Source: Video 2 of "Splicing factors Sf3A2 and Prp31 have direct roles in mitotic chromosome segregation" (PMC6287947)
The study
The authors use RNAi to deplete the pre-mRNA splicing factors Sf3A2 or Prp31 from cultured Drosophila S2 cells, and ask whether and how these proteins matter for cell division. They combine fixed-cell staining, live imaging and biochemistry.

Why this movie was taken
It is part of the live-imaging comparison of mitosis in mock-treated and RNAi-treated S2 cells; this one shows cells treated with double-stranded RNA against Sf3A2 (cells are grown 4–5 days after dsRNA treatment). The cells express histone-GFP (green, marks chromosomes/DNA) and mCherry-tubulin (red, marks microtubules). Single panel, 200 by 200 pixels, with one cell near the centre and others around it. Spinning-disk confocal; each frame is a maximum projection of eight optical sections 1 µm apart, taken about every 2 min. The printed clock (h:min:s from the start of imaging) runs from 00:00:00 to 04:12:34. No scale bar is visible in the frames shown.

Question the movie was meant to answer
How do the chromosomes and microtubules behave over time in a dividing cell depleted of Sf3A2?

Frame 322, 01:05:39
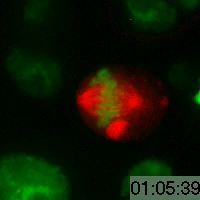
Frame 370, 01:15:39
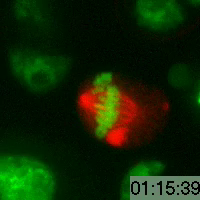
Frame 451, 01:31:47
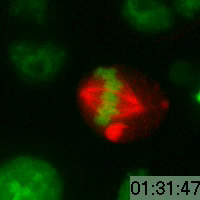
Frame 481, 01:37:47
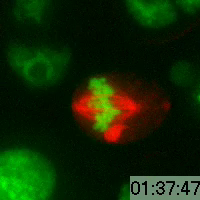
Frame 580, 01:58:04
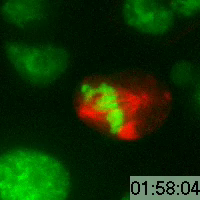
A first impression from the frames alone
Most large alignment failures start from the same end of the plate for about three hours. Seen: the hook at 56 min, the cluster at 75, the outlier at 108, the arm at 118-126, the clump at 158, the cortical arm at 178, the fragment at 192 and the lobe near 224-230 all arise at one plate end. The end next to the tubulin patch shows only short projections. Inference: a random checkpoint-active arrest should scatter errors across the plate. Recurrence at one site suggests the same few chromosomes fail repeatedly, or that this flank has poor microtubule access, or that the patch shields the other end. Failures continue at this end after the patch is lost, which favours a chromosome-specific or flank-specific fault.

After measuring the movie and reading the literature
One plate end loses chromosomes more often
In one dividing fly cell stuck in metaphase, chromosomes that slipped out of line after the first hour came mostly from the same end of the chromosome plate, in about three drawn-out episodes, and the movie cannot say why.

One Sf3A2-depleted S2 cell is held in a metaphase-like state for about four hours. The first reader noticed that chromosomes leave the plate mostly at the end away from a bright tubulin patch, and proposed a chromosome-specific fault, poor microtubule access on that flank, or protection by the patch.

The missing tests come first. Chromosomes cannot be identified in these images, and no second Sf3A2 S2 movie exists, so the claim rests on 1 cell. The access idea predicts more error when the flank has less tubulin; the measurement gave the opposite sign (+0.40 overall), with no useful lead.

The bias itself is there after 57 min. The far third holds on average 5.9% of the chromatin signal off-axis against 2.6% at the patch end; large excursions number 44 of 97 time points against 4, and the sign survives nine analysis settings. It beats a persistence-matched null over 57-254 min (p at most 0.029), but not in 142-198 min alone, and the start time was chosen after seeing the data. Before 57 min the bias is absent or reversed, and the largest late mass docked at the patch end. At 142-172 min the ends are equal, and the late lobe is largely mid-plate. The listed failures collapse to about three episodes: hooks, one fluctuating arm, and one arm that sheds a fragment while the plate turns about 100 degrees. In 32-min blocks 6 of 7 favour the far end, p=0.125.

Two further things are seen. Strays move toward pole A before the rotation and to the pole B side during it. The fragment remains near one cortical spot while the spindle turns. With a flank that has less tubulin at about nine in ten time points, this suggests a lopsided spindle and persistence of displaced chromosomes. It is not proof: alignment was best at 142-172 min with the flank at its poorest, the A-side flank was not poorer at 98-142 min, and fibres travel with chromosomes. A chromosome-specific fault is untested, not refuted. Patch protection is unlikely on timing.

The paper describes oscillation and dispersal in such cells and prints stills of this one in Figure 2, without comment on place; Figure 7 shows generally reduced Ndc80 at kinetochores. Weaker forces at plate edges are published in human cells, as are scattering with rotation, cycling polar chromosomes and position-biased errors. What is left is a one-cell example of one-sided recurrence. Many Sf3A2-depleted cells in 3D with a kinetochore marker would test it.

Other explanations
1. Same few chromosomes failing (first reader's favourite), 25%. For: long autocorrelation; the 98-140 min arm could supply the later fragment. Against: no marker; bodies merge with the plate and identity is lost; off-plate share ranges from near 0 to 0.14 against a fragment of about 0.03; different poles. 'Faulty chromosome' and 'bad position' are confounded, as neighbours in a plate probably keep their places (inference).
2. Chance plus persistence, 20%. For: about three episodes (three of three on one side: 1 in 4 by chance); 32-min blocks p=0.125; second half not significant; start time chosen afterwards. Against: AR(1) p<=0.029 for 57-254 min.
3. Tubulin patch protects the other end, 3%. For: that end is cleaner while the patch is visible after 57 min. Against: with the patch present before 57 min that end had more error and received the largest mass; it stayed clean (0.018) at 172-198 min, when the patch disappears from view. Its disappearance coincides with arrival of the rotating pole (frames 841-880), so it may have merged or been hidden.
4. Cohesion fatigue as the whole cause, 2%. For: hours of arrest, scattering, rotation. Against: the paper reports unseparated sisters; it does not predict one end.
5. Artefact, <5%, overlapping. Sign robust and visible by eye; maximum projection hides depth and tilt.

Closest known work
Nearest: PMC12935310 (opened by passages): in human RPE1 metaphase, K-fibre pulling and centromeric stiffness fall toward the plate periphery and motion is more stochastic. Same: plate edge behaves differently. Left as new: one-sided recurrence for hours in a single arrested fly cell.
PMC3149067 (opened by passages): in extended metaphase arrest a few chromatin masses leave first, then scattering and spindle rotation, with partial cohesion loss. Differs: human cells, single chromatids; no one-end analysis in the passages read.
PMC11906157 (opened by passages): pseudo-metaphase arrest; aligned chromosomes later become polar and cycle back; rotation measured. Differs: Vif in human cells; no plate-end bias in the passages read.
PMC9300461 (opened by passages): peripheral chromosomes, especially behind poles, congress late and missegregate more. Differs: set at nuclear envelope breakdown, human cells.
PMC9066052 (abstract opening only): misaligned chromosomes ensheathed in endomembranes; possible but untested reason for a stuck fragment.
PMC2537813: search words not found, no use.

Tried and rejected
Microtubule shortage predicts error: wrong sign (+0.40, +0.52); far-minus-near tubulin vs far-minus-near error 0.01; poorest-side tubulin vs error 0.17. Lead-lag of far tubulin: 0.24, 0.11, 0.10, 0.07, -0.04. Lead-lag of spindle offset: 0.58 to 0.65 at 6 samples, too autocorrelated to order. Frame-to-frame coupling: none. First B-side offset was inflated by the patch (about -0.4, falling to about -0.1 when restricted) though rho stayed 0.55. Patch-shield model: rejected on timing. Identity from clump brightness: unusable. Videos 3 and 9 as quantitative controls: plate-axis measure unreliable there.

